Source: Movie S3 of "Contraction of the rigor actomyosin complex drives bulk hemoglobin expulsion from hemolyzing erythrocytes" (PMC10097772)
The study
The authors use a single short electric pulse (3.5 kV/cm, 40 µs) to permeabilise isolated human red blood cells suspended in isotonic sorbitol solution between two electrodes. They film the cells at high speed and analyse their shape, size and position, and how hemoglobin leaves them.

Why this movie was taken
To make the cell contents visible around hemolysis. There are two panels. Left ("Video for Fig. 3A"): phase contrast, no dye; hemoglobin-rich material is seen by its refractility. Right ("Video for Fig. 3B"): combined fluorescence and transmitted light of a cell loaded before the pulse with carboxyfluorescein (CF, green), a small dye marking the cell interior. Printed times are in seconds, with 0 at the onset of hemolysis. The panels run on different clocks: left -0.22 to 0.38 s, right -0.22 to 0.98 s. The moment of the pulse is not marked. Scale bars 5 µm.

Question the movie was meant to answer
What happens to the cell and to its contents around the onset of hemolysis?

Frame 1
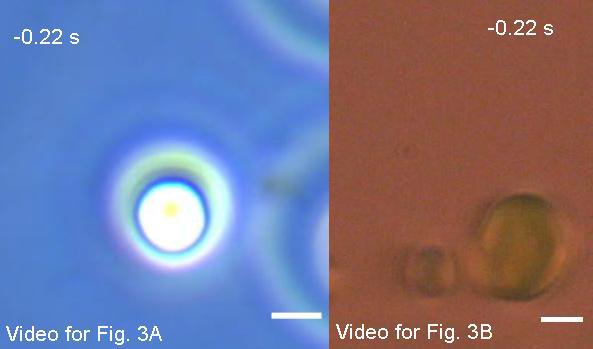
A human red cell is essentially a bag of concentrated hemoglobin, with no nucleus or organelles, enclosed by a lipid bilayer anchored to a spectrin skeleton. Its excess membrane area normally allows a deformable biconcave disc, while low cation permeability and ion pumping hold its volume steady. The membrane bends and shears easily but barely stretches in area.

Electroporation breaks that volume control. If the pores admit small solutes such as sorbitol but retain hemoglobin, the trapped protein draws in water by colloid osmosis. The cell rounds up, uses its spare area and comes under tension until the membrane ruptures. In the study's wider-field recordings, pulsed cells do lose their dimples before they fade. The experiment asks how the contents leave then: through one opening or over the whole surface, and with what recoil or shape change.

Now, 0.22 s before hemolysis, the cells still hold their contents. The phase-contrast cell is round with no central dimple and strongly refractile, consistent with a swollen sphere full of hemoglobin; no material is streaming from it. The CF panel holds a small, roughly 6 µm body of red-cell size beside one about twice as wide. Neither outshines its surroundings, so CF inside is probably self-quenched or masked by hemoglobin; no dye is seen outside. The cells are probably already permeabilised and near their area limit, although a single frame shows neither the pulse nor active swelling.

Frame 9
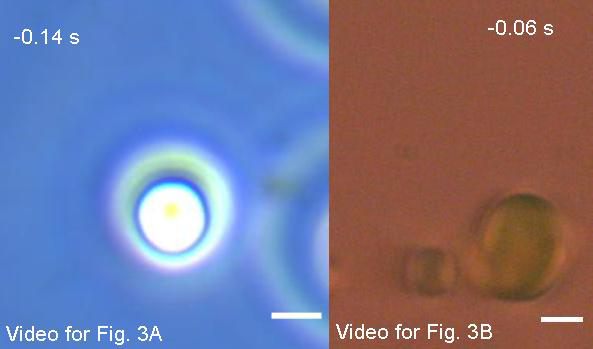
All the cells still hold their contents, and none changes visibly in size, outline or place. The phase-contrast cell stays strongly refractile at 0.14 s before hemolysis, with no hemoglobin plume beside it. In the CF panel neither the red-cell-sized body nor its larger neighbour shows dye outside its margin with only 0.06 s to go.

This steadiness suggests that any remaining colloid-osmotic swelling is too slow or too small to see over about a tenth of a second. Near the limit of membrane area, a slight further gain in volume could raise tension substantially without altering the profile, so rupture need not be preceded by a visible bulge.

CF is a small, charged molecule, far smaller than hemoglobin. The lack of a dye cloud argues against a large opening already being present, but a slow leak through small pores would go unnoticed in so short a window, especially as the dye inside is not yet bright. If the membrane is yielding, it is probably doing so below the resolution of these images.

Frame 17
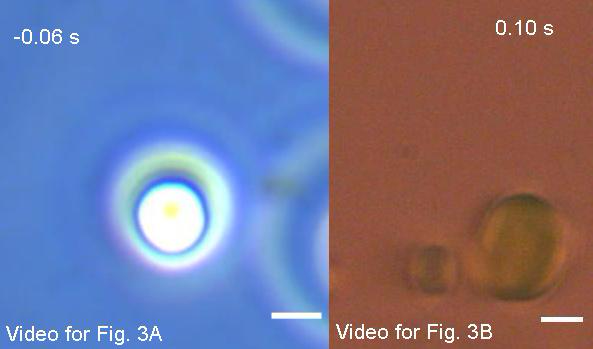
In the CF panel the marked onset of hemolysis has passed, yet 0.10 s later the red-cell-sized body keeps its rounded outline and its place to within about 0.3 µm, and no dye cloud lies beside it. Its larger neighbour is unchanged too. No membrane has burst wholesale, and the printed zero precedes any release visible here.

If a rupture has opened, it is probably small. A modest opening could relieve tension by letting out only a little fluid, since membranes tolerate just a few percent of area stretch. Even a small, mobile dye must reach such an opening to leave, so emptying could lag well behind rupture. Early leakage could also be diluted too quickly to see, or be directed out of the focal plane.

The phase-contrast cell, still 0.06 s before its own onset, remains equally refractile and unchanged in size and position, so its hemoglobin is still largely retained.

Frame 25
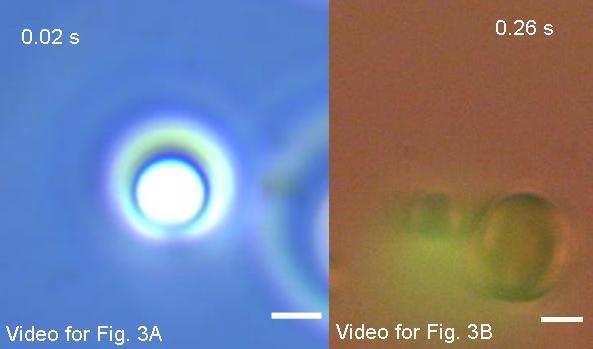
Both lysing cells now start to travel just before their contents are seen to escape, each away from the side that leaks. The smaller, red-cell-sized body of the CF panel begins to move at about 0.14 s, amid a faint diffuse glow of dye. CF then appears against its trailing side at 0.18 s and spreads as a one-sided plume, while the cell reaches about 60 µm/s and has moved 6 µm by 0.26 s. That asymmetry favours one rupture, or a tight cluster, over leakage across the whole surface. CF probably brightens as it escapes self-quenching and absorption by hemoglobin.

The phase-contrast cell stays still until about -0.04 s, then accelerates and covers about 2.4 µm by 0.02 s. Its trailing margin flattens and becomes notched from 0.01 s, probably at the opening, although the core remains refractile, so much hemoglobin is still inside.

Its neighbours complicate the cause. The adjacent cell shifts about 1.4 µm the same way from about -0.03 s, and the cell at the corner leaves the field within about 0.05 s. A shared flow, or nearly simultaneous lysis, could therefore contribute. In the CF panel the larger body stays in place, which favours thrust from outflow there. Viscosity damps motion almost instantly at this scale, so continued movement needs continuing thrust or flow; stored membrane tension is one possible source.

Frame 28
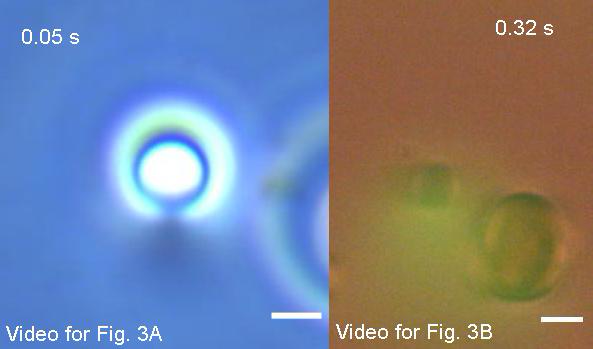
Hemoglobin is now leaving the phase-contrast cell as a jet through one site. From 0.03 s a dark plume grows from the notch in its trailing margin; expelled hemoglobin probably looks dark because, once diluted, it retards light less than the thick cell. The refractile core shrinks and flattens mainly on that side, while the outer outline barely shrinks. This fits hemoglobin being depleted first near the opening, without collapse of the whole cell. The gap in the halo is optical and does not measure the hole.

The cell travels about 2 µm directly away from the plume in 0.03 s, and the smaller CF-loaded cell about 3.5 µm in 0.06 s as its dye cloud broadens. The larger CF body stays put, but the phase-contrast neighbour still drifts about 0.5 µm the same way. Its drift is slowing while the lysing cell speeds up, so flow alone does not explain the lysing cell's motion, though it may add to it. Sustained outflow, probably driven by membrane and skeletal tension, would need to supply only a few piconewtons against viscous drag.

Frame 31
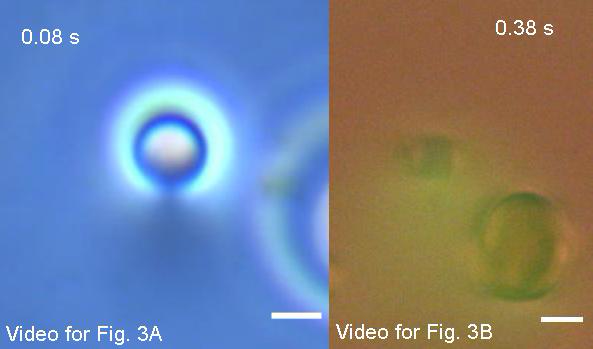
Hemoglobin keeps draining from the phase-contrast cell through the same site, and the depletion now reaches the whole core. Refractility fades first beside the opening at 0.07 s, then throughout the core by 0.08 s, while the dark ring around it keeps its width and draws toward the opening. Earlier loss may have been hidden by saturation, and phase brightness is not proportional to concentration.

Expelling fluid alone would shrink the cell without diluting what remains. Dilution at nearly constant size suggests that outside solution enters as hemoglobin leaves, by osmotic inflow through small pores, exchange at the opening, or both. This weakens my earlier view that stored tension mainly drives the outflow; continuing colloid osmosis could help sustain it.

The cell moves another 2 µm directly away from its plume, with no clear slowing. The smaller CF-loaded cell moves about 3.4 µm in 0.06 s as its released dye spreads and pales, while its neighbour stays put.

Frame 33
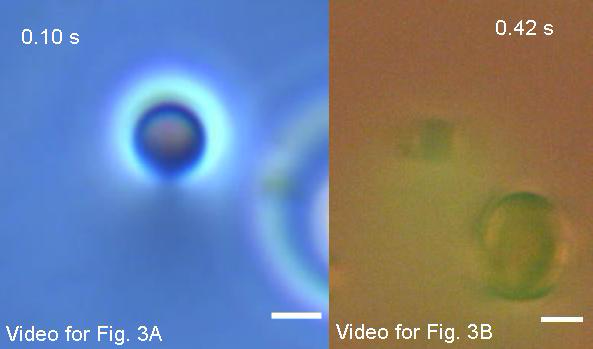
The phase-contrast cell keeps emptying through the same opening, but its darkening does not mean it is already a ghost. A thick, hemoglobin-rich sphere can delay light enough to look inverted, or bright. As hemoglobin dilutes, the delay should fall into the ordinary range where objects look dark, so the dim core and persistent halo suggest that appreciable hemoglobin remains. The core darkens most beside the opening, leaving the cell's leading half less depleted.

Loss is quick for this protein: diffusion across several micrometres of hemoglobin solution would probably take tenths of a second, so flow probably helps carry it out. The dark boundary stays the same width and tapers toward the opening, again favouring replacement of lost volume over collapse.

The cell advances about 1.1 µm in 0.02 s, leaving its plume behind to broaden. The CF-loaded cell moves about 2 µm in 0.04 s as its released dye pales. Both are perhaps slightly slower than before, close to measurement error, so thrust persists.

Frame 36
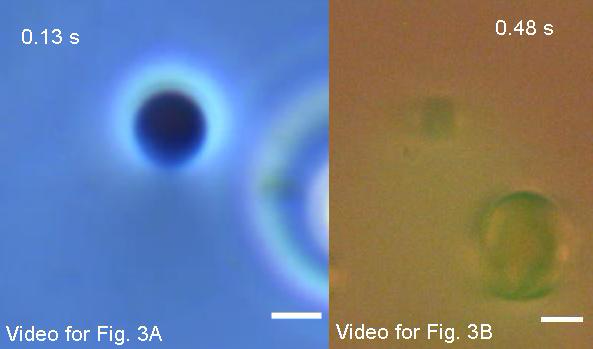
Outflow is now weakening in both cells, though neither has stopped. The phase-contrast cell advances about 1.2 µm in 0.03 s and the CF-loaded cell about 2.5 µm in 0.06 s, both near 40 µm/s, compared with roughly 55 and 50 µm/s just before. The phase-contrast cell keeps its diameter, so its drag should be similar and the slowing implies less thrust. As hemoglobin dilutes, its colloid-osmotic pull on water probably falls; relaxing tension or a narrowing opening could contribute.

The last bright part of the phase-contrast core, in the leading half, disappears by about 0.13 s, leaving the interior almost uniformly dark. Dilution has thus spread across the cell, but strong darkness still suggests considerable retained hemoglobin. The paling halo fits a falling optical delay, and the fading plume suggests that released protein disperses faster than it is replenished. Around the CF-loaded cell, the dye has spread into a faint haze, while its larger neighbour remains in place.

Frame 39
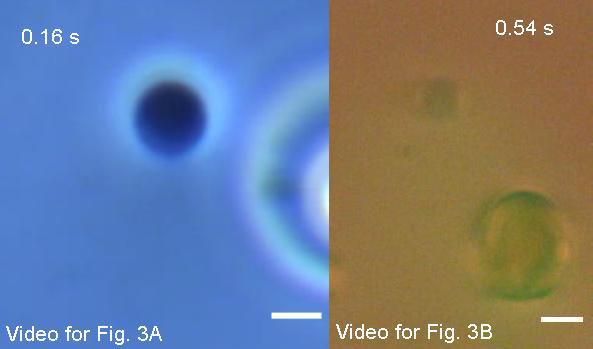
Both lysing cells are still expelling fluid, but what leaves now probably carries less hemoglobin or dye. The phase-contrast cell moves about 1 µm in 0.03 s and the CF-loaded cell about 2.3 µm in 0.06 s, only a little slower than before, whereas the hemoglobin plume has nearly vanished. Because the cell interior is becoming dilute, the same outflow would deliver less protein, so the plume can fade before the thrust does.

The phase-contrast cell keeps its roughly 7 µm diameter as its halo pales further, which again favours dilution by incoming solution over deflation. It remains darkest in its leading half and paler toward the opening, so hemoglobin has probably not mixed evenly and a good share is still inside. The CF-loaded cell's contrast also continues to fade.

Bulk flow remains hard to exclude. A small speck that the CF-loaded cell has passed does not move, but it has been there from the start and may be stuck to the glass. The refractile phase-contrast neighbour is now moving again, about 1 µm in the same direction over these 0.03 s.

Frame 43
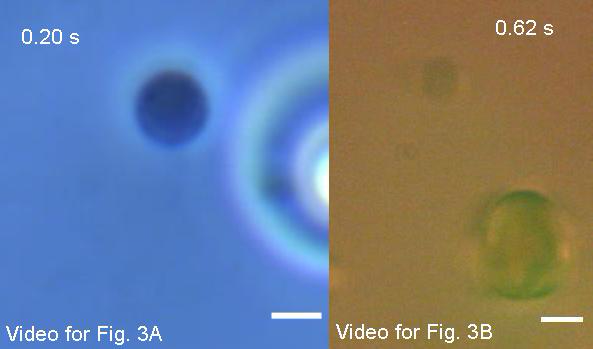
Both lysing cells are running down: hemoglobin and dye are becoming scarce inside them, and the outflow that pushes them is weakening. The phase-contrast cell advances about 1 µm in 0.04 s (near 26 µm/s) and the CF-loaded cell about 2.5 µm in 0.08 s (near 31 µm/s), both slower than before but not stopped.

The phase-contrast cell's interior and halo pale steadily while its diameter stays near 7 µm. The earlier gradient from leading half to opening is also flattening, leaving mainly a slightly darker leading rim, so the remaining hemoglobin is probably mixing as it dilutes. Less trapped protein would draw in less water, fitting the loss of thrust, although relaxing tension or a closing opening remains possible. The remaining contrast shows that it is not yet empty.

The phase-contrast neighbour keeps travelling about 1.5 µm in the lysing cell's direction while its halo also broadens, perhaps from defocus or a sideways shift. It does not slow as the lysing cell does, so one current carrying both at the same speed fits poorly.

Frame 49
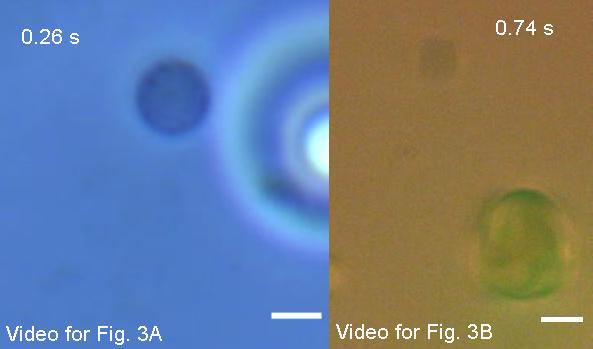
The phase-contrast cell is becoming a hemoglobin-poor ghost, and the thrust on both lysing cells keeps falling. Its interior pales until it is lighter than its rim and its halo almost disappears, while its diameter holds near 7 µm. Incoming solution has therefore replaced most of the lost hemoglobin without the envelope collapsing. The rim probably reflects the membrane, skeleton and remaining protein; some darkness persists, so emptying is incomplete.

The phase-contrast cell advances about 1.1 µm in 0.06 s and the CF-loaded cell about 2.3 µm in 0.12 s, both now near 20 µm/s. Motion and contents decline together, as expected if trapped hemoglobin draws in the water that sustains the outflow, though resealing would also slow them.

The phase-contrast neighbour moves more than 2 µm the same way at about 40 µm/s. One shared current would not simply explain one slowing while the other moves faster, so the neighbour may be lysing too; defocus and cropping prevent a firm reading. In the CF panel, dye now rises around and below the large body's lower end, though the first cell's plume has dispersed. This suggests a second release, from that body or from a cell beyond the field.

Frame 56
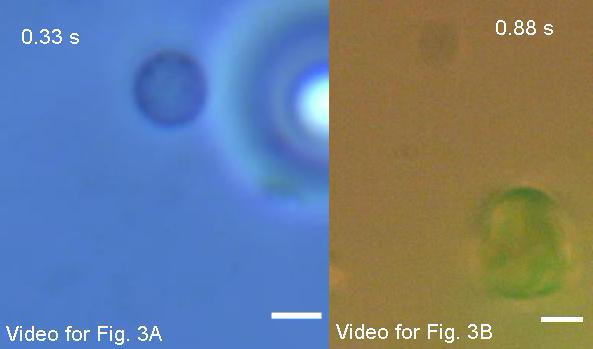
Both lysing cells are nearing the end of emptying, and the outflow that drives them dies away gradually. The phase-contrast cell advances about 1 µm in 0.07 s and the CF-loaded cell about 1.9 µm in 0.14 s, both now near 14–15 µm/s. This smooth decline, without a sudden stop, favours a fading driving pressure, although slow narrowing of the opening would look similar. The phase-contrast cell keeps its roughly 7 µm diameter as its interior pales further inside the persistent rim, and the CF-loaded cell is barely visible.

The large CF body is no longer quiet. Dye keeps rising over its lower end and in the solution beside it, its lower half looks creased, and its upper margin has crept about 0.7 µm from its starting place. It may be starting to leak from that end, but a dye source beyond the field is also possible.

The phase-contrast neighbour moves about 4 µm in the same 0.07 s, far faster than the lysing cell, and is still refractile. A dark patch near its lower edge has been in this place since before hemolysis, so it is probably a stuck particle seen through the moving halo, not released hemoglobin. No opening is visible, so lysis of this cell is a guess, but the difference in speed makes one shared current unlikely.

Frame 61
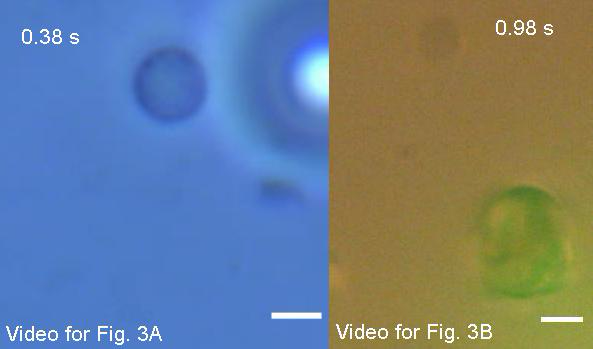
Both lysing cells are now close to spent: they remain as round, pale ghosts, and the outflow that pushed them has almost died away. The phase-contrast cell advances only about 0.4 µm in 0.05 s and the CF-loaded cell about 0.7 µm in 0.10 s, both near 7–8 µm/s, roughly half their last speeds. The phase-contrast ghost keeps its 7 µm diameter and dark rim, so the membrane and its skeleton survive as a closed-looking envelope after most hemoglobin has gone. The slight residual drift suggests that the opening may not have fully resealed, although faint background flow could also explain it.

The large CF body and the solution at its lower end grow brighter with dye, and its upper margin has now advanced about 1 µm in all. That resembles the start of another release with motion away from it, but the brightening reaches the edge of the field, so the source may lie outside.

The phase-contrast neighbour still moves near 50 µm/s while strongly refractile, so it retains much hemoglobin. The dark patch sharpens but stays put as the neighbour's halo clears it, as a stuck particle would. The neighbour's speed suggests its own jet, but none is visible.

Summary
A permeabilised red cell in sorbitol probably swells because hemoglobin, trapped behind small pores, draws in water until the membrane ruptures. Swelling itself is not seen here: both lysing cells are already round at -0.22 s. The phase-contrast cell is still until about -0.04 s, then moves, is notched at 0.01–0.02 s, and ejects a hemoglobin jet from 0.03 s. Its core dims by 0.08 s, and its interior pales to a ghost by 0.38 s at nearly constant diameter, about 7 µm, so incoming solution must replace what leaves. The smaller CF-panel cell starts moving at about 0.14 s on its own clock, shows an escaping dye plume at 0.18 s and is barely visible by 0.98 s. Each cell travels away from its plume, about 13 and 27 µm in all, at roughly 60–65 µm/s early on, slowing to 6–9 µm/s as its contents run down. Viscosity would stop a coasting cell almost at once, so a few piconewtons of thrust, or a flow, must continue. Colloid osmosis probably sustains the outflow, with membrane tension contributing; neither is measured.

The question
The movie answers partly: clearly for the route of escape, less so for mechanism. Hemoglobin leaves as a one-sided jet, the cell moves the opposite way, and a round ghost remains. The notch at 0.02 s, the plume and dark core at 0.10 s, and the pale ghost at 0.38 s show this. CF supports it with a one-sided cloud at 0.26 s that disperses by 0.62 s, while the cell keeps moving. One opening, or a tight cluster, is the best reading. The opening's size and resealing, the remaining hemoglobin and the driving pressure are not resolved. Background flow is not excluded in the phase-contrast panel, where both neighbours begin moving the same way at nearly the same moment; the larger CF body, in place early on, argues against it in the other panel unless it is stuck. Travel is not inevitable either: in the study's ATP recording all ten tracked cells lose contrast while staying nearly in place, perhaps through adhesion or a different leak. Red cells also carry nonmuscle myosin IIA, whose contractility affects membrane tension and shape (PMC7274484); this movie does not test it, but the steady diameter gives no sign of whole-cell contraction.

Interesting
First, both lysing cells travel in the same direction on the screen, as do the phase-contrast neighbours. In the study's wide-field recording, about three quarters of tracked cells drift one way after the pulse, before most have faded, and almost none go the other way. Openings might form at the pole facing one electrode, or the pulse may set up a flow or drift. Confidence is moderate for the shared direction, low for its cause. Reverse the polarity and include tracer beads.

Second, both lysing cells start moving about 0.04 s before a plume is visible; the phase-contrast cell covers about 2.4 µm by 0.02 s. A small opening may already be ejecting fluid, or a flow may start them. Confidence is high for the order, low for its cause. Film faster, with beads and a small dye.

Third, late in the CF panel a second rise of dye appears around the lower end of the larger body, about 10–12 µm across, which becomes flattened and creased there while its upper margin creeps about 1 µm the other way. It may be starting to lyse, or dye may come from beyond the field. It looks too large for one spherical red cell, so it may be a leukocyte or fused cells. Confidence is low. Film longer with a wider view, stain for nuclei and CD45, and record fluorescence alone.

